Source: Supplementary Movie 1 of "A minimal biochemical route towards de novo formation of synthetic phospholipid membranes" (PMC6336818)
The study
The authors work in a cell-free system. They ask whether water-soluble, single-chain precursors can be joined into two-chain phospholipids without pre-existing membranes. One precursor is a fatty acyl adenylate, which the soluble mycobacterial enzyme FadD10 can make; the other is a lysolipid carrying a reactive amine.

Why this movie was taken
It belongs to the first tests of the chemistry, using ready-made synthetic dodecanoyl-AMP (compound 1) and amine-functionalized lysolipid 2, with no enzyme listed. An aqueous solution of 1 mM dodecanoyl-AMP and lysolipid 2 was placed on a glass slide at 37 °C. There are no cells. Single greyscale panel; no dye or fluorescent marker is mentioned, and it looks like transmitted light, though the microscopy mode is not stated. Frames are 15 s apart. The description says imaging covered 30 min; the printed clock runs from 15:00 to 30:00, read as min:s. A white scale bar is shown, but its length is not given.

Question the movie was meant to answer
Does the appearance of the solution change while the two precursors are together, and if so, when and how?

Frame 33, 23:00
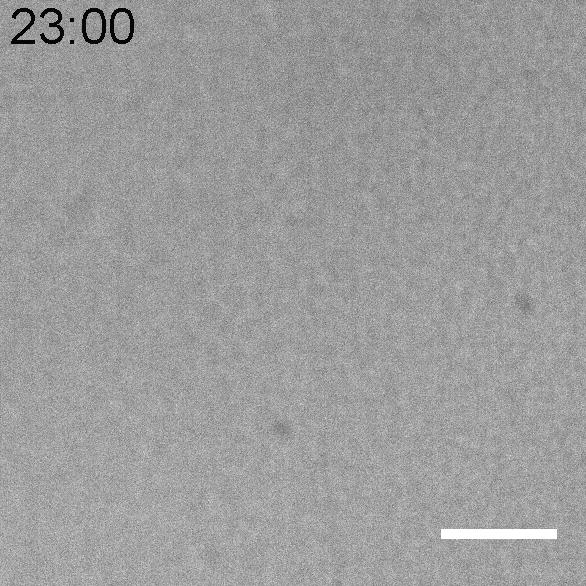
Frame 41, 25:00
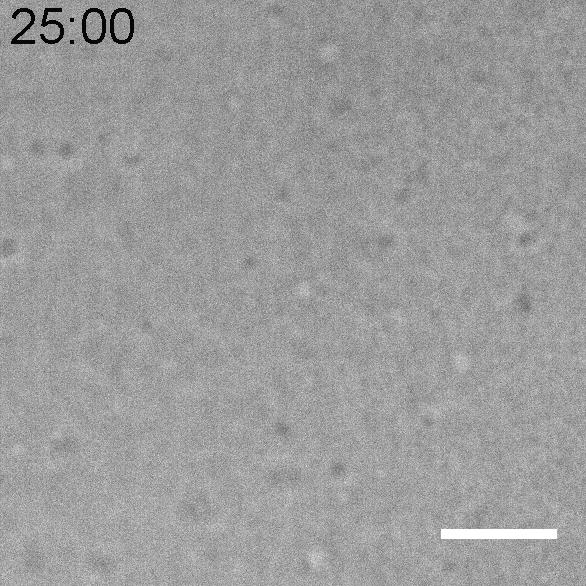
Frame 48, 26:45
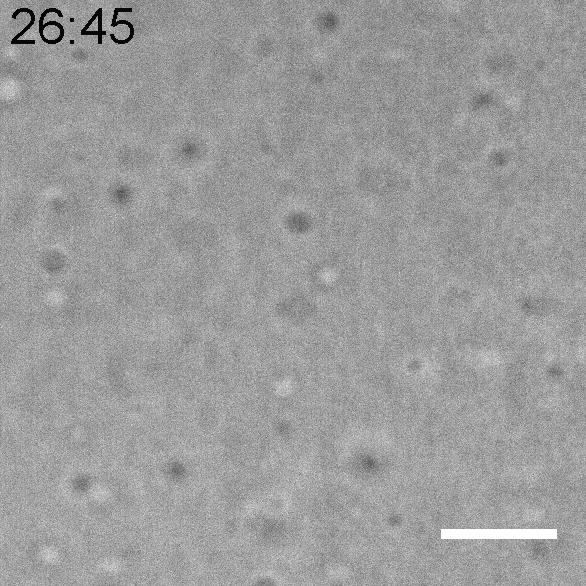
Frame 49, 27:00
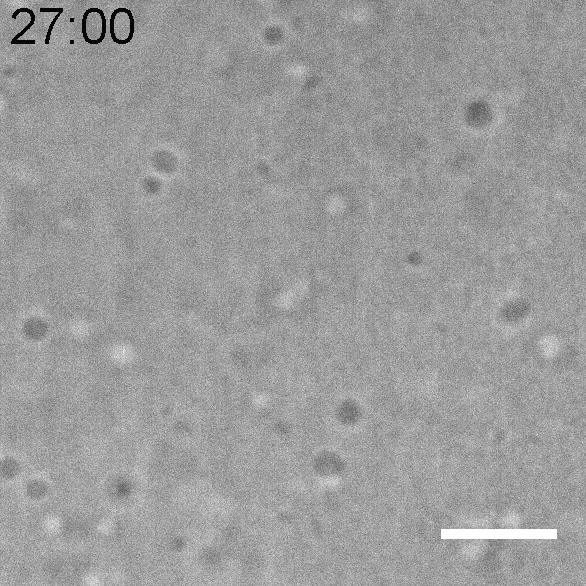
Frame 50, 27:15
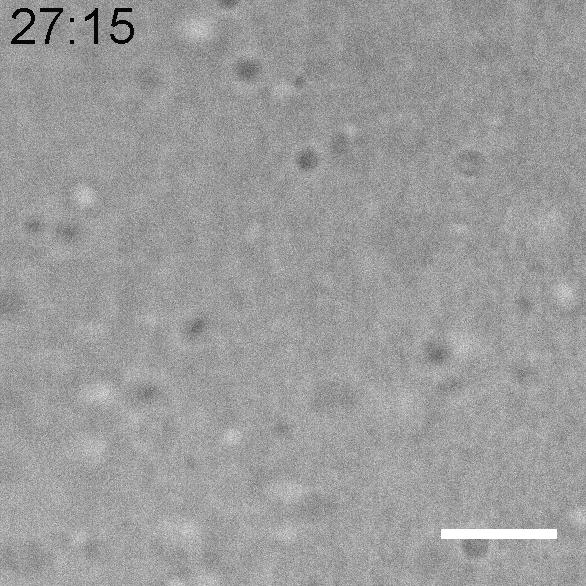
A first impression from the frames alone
Visible lipid assemblies appear across the field within about a minute after a long clear phase, with a roughly doubling early count. Frames: no population is visible from 15:00 to 23:30. The earlier notes record about five specks at 23:45, approximate doubling every 15 s to 24:30, and many dozens by 24:45-25:00. Edged discs exist by 25:15. Established knowledge: single-chain amphiphiles can hold bilayer-forming lipid in micelles up to a saturation fraction, and membrane-promoted coupling can be self-accelerating in related synthetic-lipid systems. Inference: the two-chain product probably crosses an assembly threshold. Autocatalysis, delayed nucleation, or steady growth of many hidden particles past the detection limit would look the same. The early doubling does not by itself prove self-acceleration, because the count depends on visibility.

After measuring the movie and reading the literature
Lipid particles appear abruptly, probably after most synthesis
In the one movie that starts from a clear mixture of two soap-like precursors, the liquid stays clear until about 23.5 minutes on the clock and then fills with growing micron-sized particles, probably lipid vesicles, within about 90 seconds; whether the lipid itself had mostly been made before then was not tested in this sample.

The decisive tests are missing: product or scattering in this sample, either precursor alone on the slide, seeding with preformed vesicles, or a replicate. The evidence is one onset in one field; neither of the two other movies opened starts from a clear mixture.

The observation itself is real. The solution shows two fixed specks and one drifting object until about 23:30. Spots then go 4, 7, 30, 49, 83, 102, 128, 152 in successive frames, against 5 false positives in the first 28 frames together. Left, middle and right thirds fill together, and fixed specks show no refocusing. A stricter threshold shifts the onset by 15-30 s.

The doubling does not hold. It rests on single-digit counts; from 23:45 the rise is linear.

Early hidden texture is limited but not absent by proof: variance is flat to 23:15, and a tenth of late amplitude would have been noticed, but a twentieth would not. Steady power-law growth from before 18:00 fits badly; starts at 21:00-23:00 fit. Nanoscale vesicles remain possible.

The particles also grow after they appear. Only 4 of 124 early detections are very strong, against 171 of 819 late ones, and early spots are narrower. This disfavours a mature population drifting or settling into view. Early spots are mostly dark, however, so filling of all depths at once cannot be claimed.

The cause is untested. The paper's HPLC, at the same 1 mM and 37 C, shows product near 85% of its 60-min level at 15 min and about 5% more by 30 min. If the clock counts from mixing, visible assembly lags synthesis, which favours lipid held in nanoscale aggregates before crossing a threshold. Three things weaken this: the lysolipid trace suggests lower conversion, the published rate constant disagrees with that plot, and product rises faster after 5 min than before, a hint of earlier self-acceleration.

Controls in the enzyme version give no vesicles when a component is omitted or replaced, though fatty acid without lysolipid precipitates. They support the need for coupling, but in a different system.

The paper already reports turbidity at about 20 min and vesicles, citing this movie. A micelle-then-bilayer route is proposed for another lipid in PMC13388977. What is left is the measured sharpness and its possible mismatch with conversion: a modest lead, of a known kind.

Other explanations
1. Self-accelerating synthesis at onset. For: exponential-looking first minute; product area rises faster over 5-15 min than 0-5 min (about 106 vs 62 units/min), hinting at earlier acceleration; authors say coupling likely occurs in mixed micelles or formed membranes. Against: product nearly flat 15-30 min; linear count after 23:45; exponential fits variance worse than delayed powers (29 vs 10-16); roughly straight second-order plots at 0.1 mM. If the clock does not count from mixing, or the slide is cooler, this gains weight. About 12%.
2. Hidden population growing or fusing up to the detection limit. For: authors note vesicles below optical resolution would be missed and saw about 100 nm vesicles by cryo-TEM, in the enzyme system. Against: steady power-law growth from mixing fits badly. Late fast coarsening is not excluded and overlaps the favoured view. About 14%.
3. Arrival from elsewhere. For: leftward drift of one object and weak similar drift by correlation; Methods place the aliquot on the slide after turbidity; early spots are mostly dark (30 dark, 11 bright at 24:00-24:30) and balance later, so my earlier idea that all depths fill at once is not supported. Against: no sideways front; early spots are smaller and dimmer (4/124 vs 171/819), while a mature population arriving, or large particles settling first, predicts the reverse. About 10%.
4. Precipitate or droplets instead of vesicles. For: in the enzyme system, fatty acid without lysolipid 2 gave aggregates; no membrane dye in this movie. Against: late spots are round; stained endpoint shows vesicles. About 3%.
5. Focus, display or splice artefact. Fixed specks and mean grey level (157.4 to about 156.5) argue against. About 1%.

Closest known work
Nearest opened: PMC6336818 (source; most of the article and relevant SI read): same event, reported as turbidity at about 20 min. Left as new: a measured onset of about 90 s, linear rather than sustained doubling, growth after onset, and its timing against Fig. 1d.
PMC13388977 (opened by keyword): proposes diacyl lipid made in palmitoyl-CoA micelles, then a transition to bilayers; same mechanism idea, different chemistry, no timed abrupt onset in passages seen.
PMC10415742 (opened by keyword): lysophospholipid plus thioester; precursors alone form no membranes; no time-resolved onset in passages seen.
PMC12887626 (opened by keyword): mixed micelles invoked for faster second acylation; no onset timing in passages seen.
PMC10433524 (abstract only): composition-driven micelle-to-vesicle transition without a reaction.
Brea, Cole and Devaraj 2014 (seen only as a citation): not opened, could be closer.

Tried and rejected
Refocusing: rejected by fixed specks. Noise step at frame 31 in a check: traced to the background median covering frames 1-30; removed in a check. Small variance rise at 23:00-23:30: partly the drifting object; masking puts the first 3-SD frame at 23:30. Sideways front: not seen. Sustained doubling: rejected after 23:45. Mature population arriving: disfavoured by the early-versus-late size test. Simultaneous filling of all focal depths: dropped, because early spots are dark-biased. A check object track locked onto the clock and was discarded; a check replaces it, frames 27 and 36 unreliable. Absolute radii not quantified (scale limit and defocus). Drift by correlation is inconsistent between frames, so flow speed is not claimed.

